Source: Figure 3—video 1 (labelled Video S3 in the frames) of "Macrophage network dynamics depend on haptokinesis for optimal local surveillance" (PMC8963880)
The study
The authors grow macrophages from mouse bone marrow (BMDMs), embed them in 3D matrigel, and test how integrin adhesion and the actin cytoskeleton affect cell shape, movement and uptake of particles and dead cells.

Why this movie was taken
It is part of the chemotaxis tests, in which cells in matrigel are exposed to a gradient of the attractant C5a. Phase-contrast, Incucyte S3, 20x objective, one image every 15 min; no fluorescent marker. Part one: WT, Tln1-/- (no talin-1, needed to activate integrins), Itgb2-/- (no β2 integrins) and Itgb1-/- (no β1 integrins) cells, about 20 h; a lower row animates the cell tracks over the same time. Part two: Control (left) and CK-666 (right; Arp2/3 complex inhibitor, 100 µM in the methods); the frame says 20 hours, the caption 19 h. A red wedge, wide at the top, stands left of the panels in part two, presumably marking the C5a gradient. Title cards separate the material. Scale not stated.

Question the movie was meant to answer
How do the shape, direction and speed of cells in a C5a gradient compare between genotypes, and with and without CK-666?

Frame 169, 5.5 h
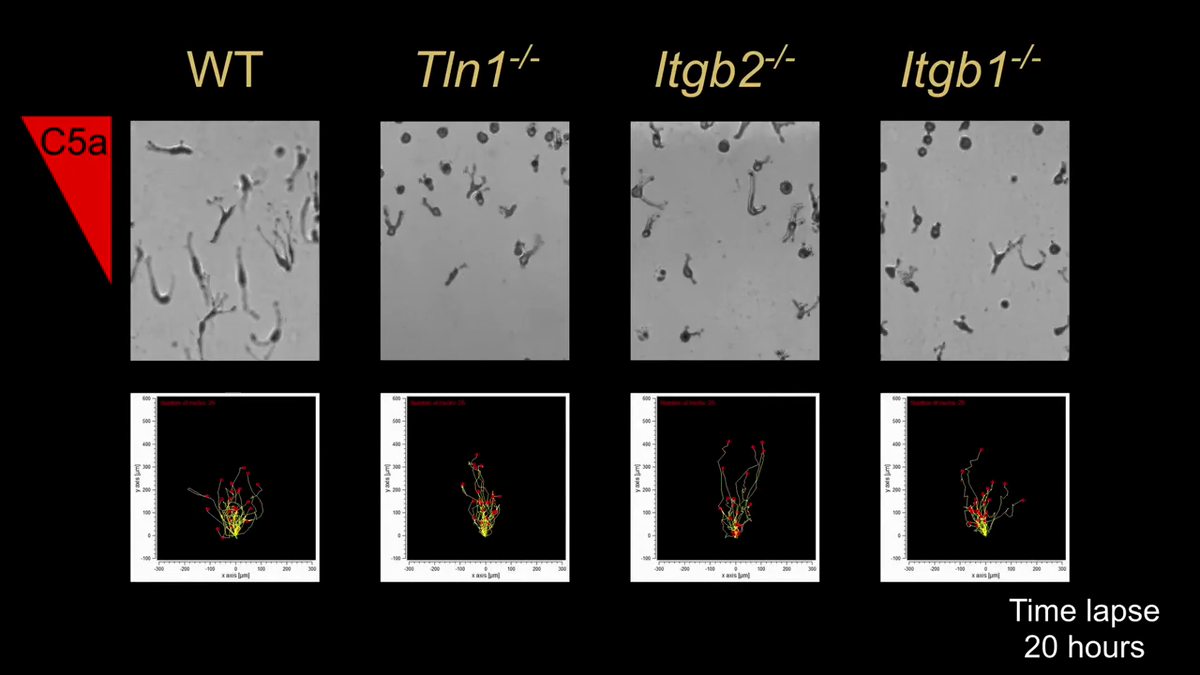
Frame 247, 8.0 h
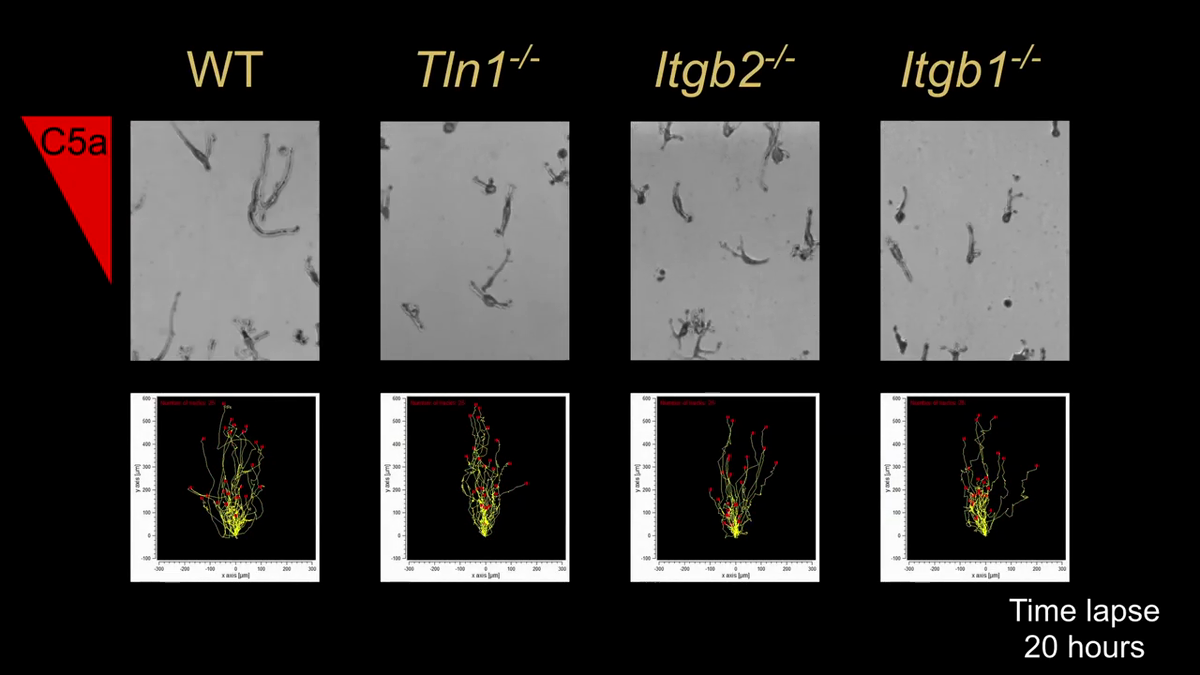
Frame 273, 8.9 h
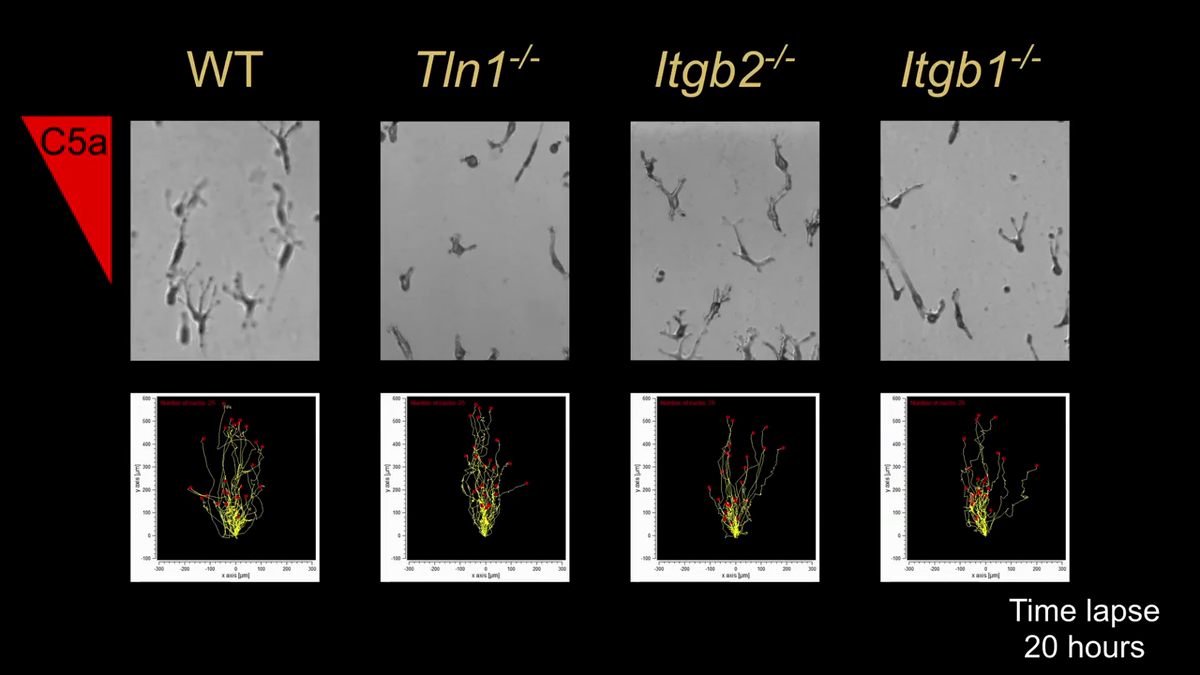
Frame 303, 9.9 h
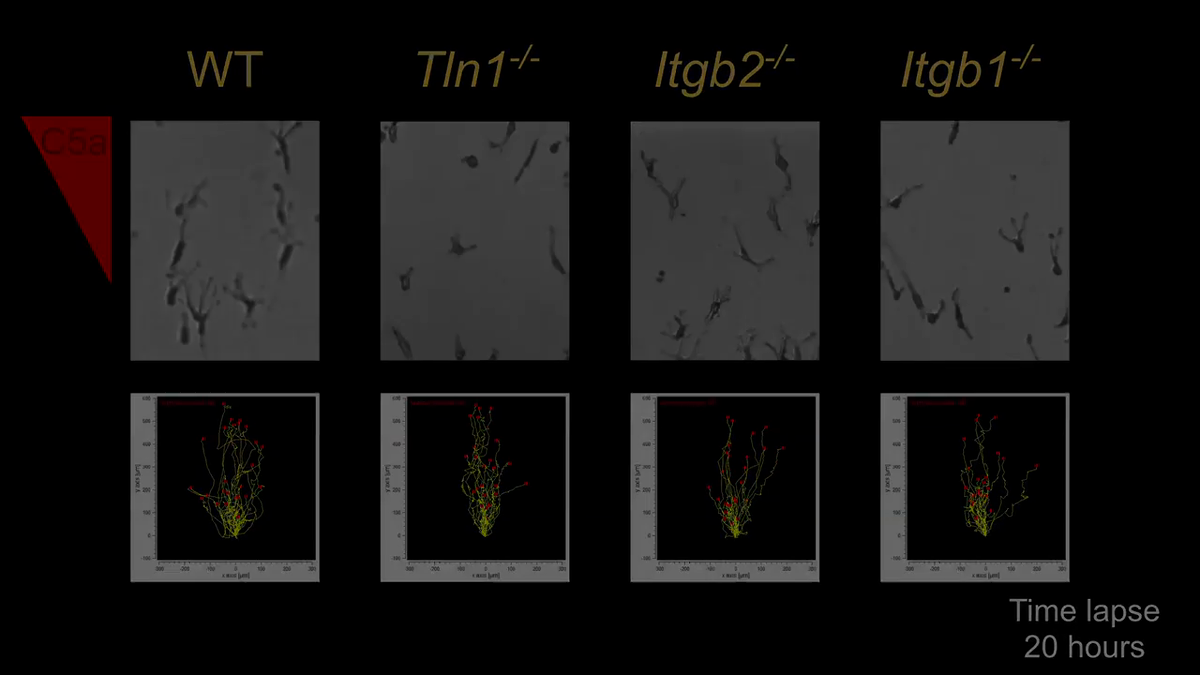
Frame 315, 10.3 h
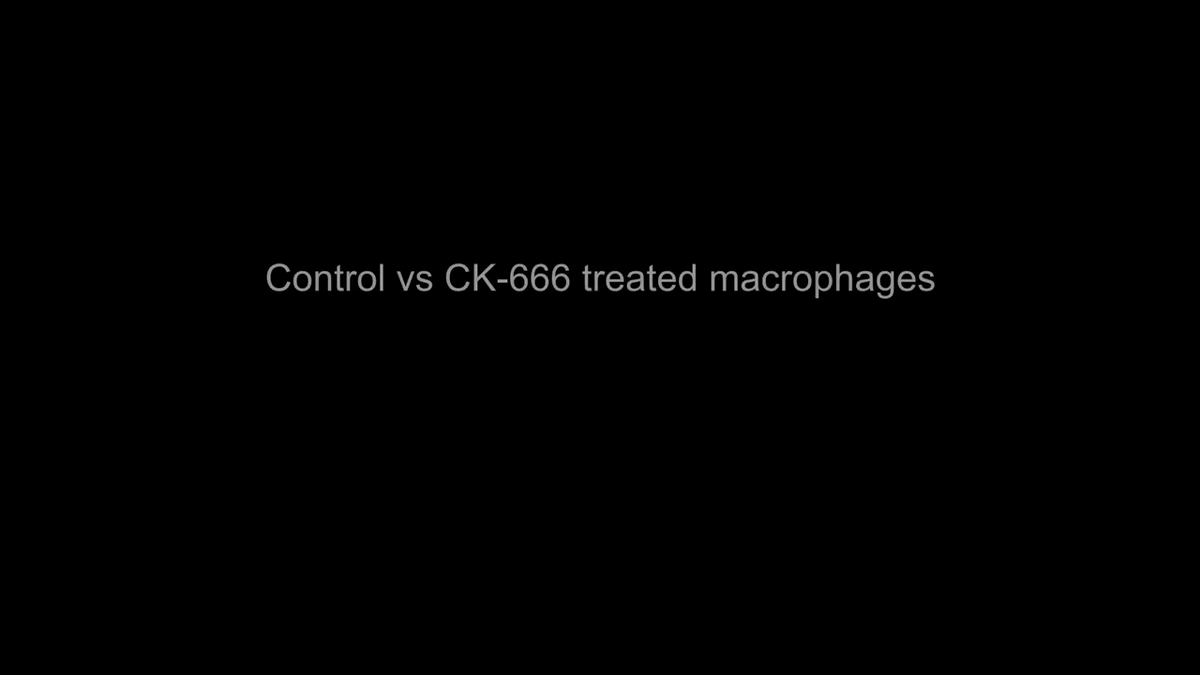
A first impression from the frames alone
Late arrivals look more branched than early climbers. Seen: around 4.5-5.1 h many climbing cells are spindles or tadpoles with one main arm. By 8.0-8.9 h WT and Itgb2-/- newcomers often carry fans of several arms. In part two, control cells shift in the same way toward V, Y and star shapes (16.6-18.9 h). The same drift in two recordings suggests a change in the signal or gel rather than in genotype. Inference: as C5a is depleted, flattened or cleared by earlier cells, the front-to-back contrast may weaken, so several fronts survive and none suppresses the others. Arm number might then report gradient quality. Established: macrophages can remove attractant. Focus drift, entry position and small fields are alternatives.

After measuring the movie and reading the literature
Later macrophages look only slightly more branched
Counted without knowing the time, macrophages crawling through a gel towards an attractant had 2.4 arms early and 2.6 arms late, a difference too small to be sure of, and they kept heading towards the source, so arm number is not shown to report a fading signal.

Macrophages climbing towards C5a put out forked arms. The first reader thought late arrivals carry more arms because the signal fades. The decisive tests, imaging C5a or holding the gradient, cannot be run on these files, and the ones that can be run do not favour the idea.

Counted without knowing the time, WT, Itgb2-/- and Control cells had 2.42 arms early (59 cells) and 2.62 late (56 cells), P = 0.22; three or more arms in 24 of 59 and 32 of 56. Newcomers in the lower half gave 2.50 and 2.67, 24 cells each. WT went the wrong way. An automated skeleton count rises in all six panels and clearly in four of them, most in Itgb2-/- and Control, but also in Tln1-/- and Itgb1-/- cells that the reader did not name. Letting large objects in steepens WT and Control, but many of these are touching cells. Matching for height and sharpness leaves WT, Itgb2-/- and Control uncertain, and adding skeleton length leaves no panel separable from zero. So late fans are real, forked cells are also present early, and a general shift is at most small.

What is measured more firmly is length: the automated skeleton grows in six of six gradient panels and three of three fields without C5a, and automated arms rise in all three of those fields. A blinded count there shows no rise, 2.75 against 2.71 in 24 cells each, so part of the automated trend may be segmentation. Direction towards the source shows no detectable fall in any of six panels, though intervals are wide; Control cells with more arms lean towards being less direct, and Itgb2-/- arms point up less often late, both in the reader's favour but weak.

My reading is slow lengthening plus measuring bias. Why cells lengthen, whether by spreading, gel change or culture age, is untested. The source paper already plots protrusiveness rising over 24 h without C5a (Fig 5F) and circularity falling, and it draws branched chemotaxing cells in Fig 3A. I found no arm count against time in the gradient in the figures of this experiment or the passages read.

Elsewhere, mouse BMDMs are reported to deplete C5a, with a sharp front and weaker chemotaxis behind (PMC13061319), and shallow gradients are linked to more protrusions in other cells (PMC12088397). Joining the two is a fair question for replicate data, but this movie does not answer it. I rate the finding ordinary.

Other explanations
1. Measuring and sampling bias (about 35%): touching cells joined, cells cut by the edge excluded, focus drift, and memorable late fans. For: blinded P=0.22 pooled and 0.42 in newcomers; WT goes the other way; more joined or large objects late in WT and Control. Against: automated slopes share a sign in 6 of 6 panels, and Itgb2-/- rises in both counts with no object above 900 px2 in either window.
2. Gradient decay or depletion raises arm number (about 6%). The needed tests, imaged C5a, a maintained or uniform C5a control, and replicates, cannot be run on these files. What could be run is against or neutral: automated arms rise without C5a; the vertical direction index does not fall with time in any of 6 panels, slopes per 10 h -0.01 to 0.09, all intervals including zero (WT 0.02, -0.12 to 0.27; Control -0.01, -0.31 to 0.23). Cells with more arms are not reliably less direct (slope per arm -0.08 to 0.02, all spanning zero); Control, -0.08 (-0.18 to 0.01), leans the reader's way. In Itgb2-/- the share of arms pointing up falls late, 0.69 to 0.59, which also leans the reader's way; it rises in Control, 0.65 to 0.83. Intervals are wide and the linker is noisy, so a modest loss of direction is not excluded. For, from print: mouse BMDMs deplete C5a (PMC13061319).
3. Position rather than time (about 4%): height and sharpness together lower the slope in Itgb2-/- and Control (0.83 to 0.39, 0.72 to 0.35) but not in WT or Tln1-/-.

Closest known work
Nearest: PMC8963880 (source, opened by passages and figures). Fig 5F plots rising protrusiveness of BMDMs in matrigel over a day: same cells and gel, no C5a. What is left as new is only whether arms also rise in C5a beyond this, which my counts do not show.
PMC13061319 (opened by passages): mouse BMDMs deplete C5a, sharpen imposed gradients and form a well-oriented front with poorer chemotaxis behind. Same cell and attractant; the passages read report direction and recruitment, not arm number.
PMC12088397 (opened by passages): model of competing pseudopods; cites experiments with more protrusions in shallow gradients. Same idea as the reader's inference, no macrophages or C5a.
PMC12757058 (opened by passages): branched macrophages and endothelial cells on patterned networks; in the model longer cells span more junctions and have more arms, and more arms weaken polarity. No C5a in the passages read.
PMC12880755 and PMC4794234 (abstract openings only, not opened): branched cells in gradients; self-generated gradients.

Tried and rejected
Arms against time, with and without matching for height, sharpness and length, and leaving out the first 3 h: after 3 h, clear of zero for Tln1-/-, Itgb2-/- and Itgb1-/-, not for WT, Control or CK-666. Size limit removed: slopes rise, but joined cells enter. First blinded set, 72 cells: 2.42 vs 2.58, P=0.46; repeated on 48 lower-half newcomers. The no-C5a blinded set was first scored on 36 of 48 cells and completed to 48. The last 12 were shown after the new gradient cells and scored higher than the first 36, so scoring was not uniform. Blinding hid time and panel, but one observer scored everything, knew the question, and had already seen the frames. Black strip in the no-C5a crops of a check removed in a check, no change. A crop offset in checks was corrected before measuring. Fields differ in optics, so absolute counts are not compared between movies. Cells recur between frames and there is one field per condition: not biological replicates. No C5a was imaged.

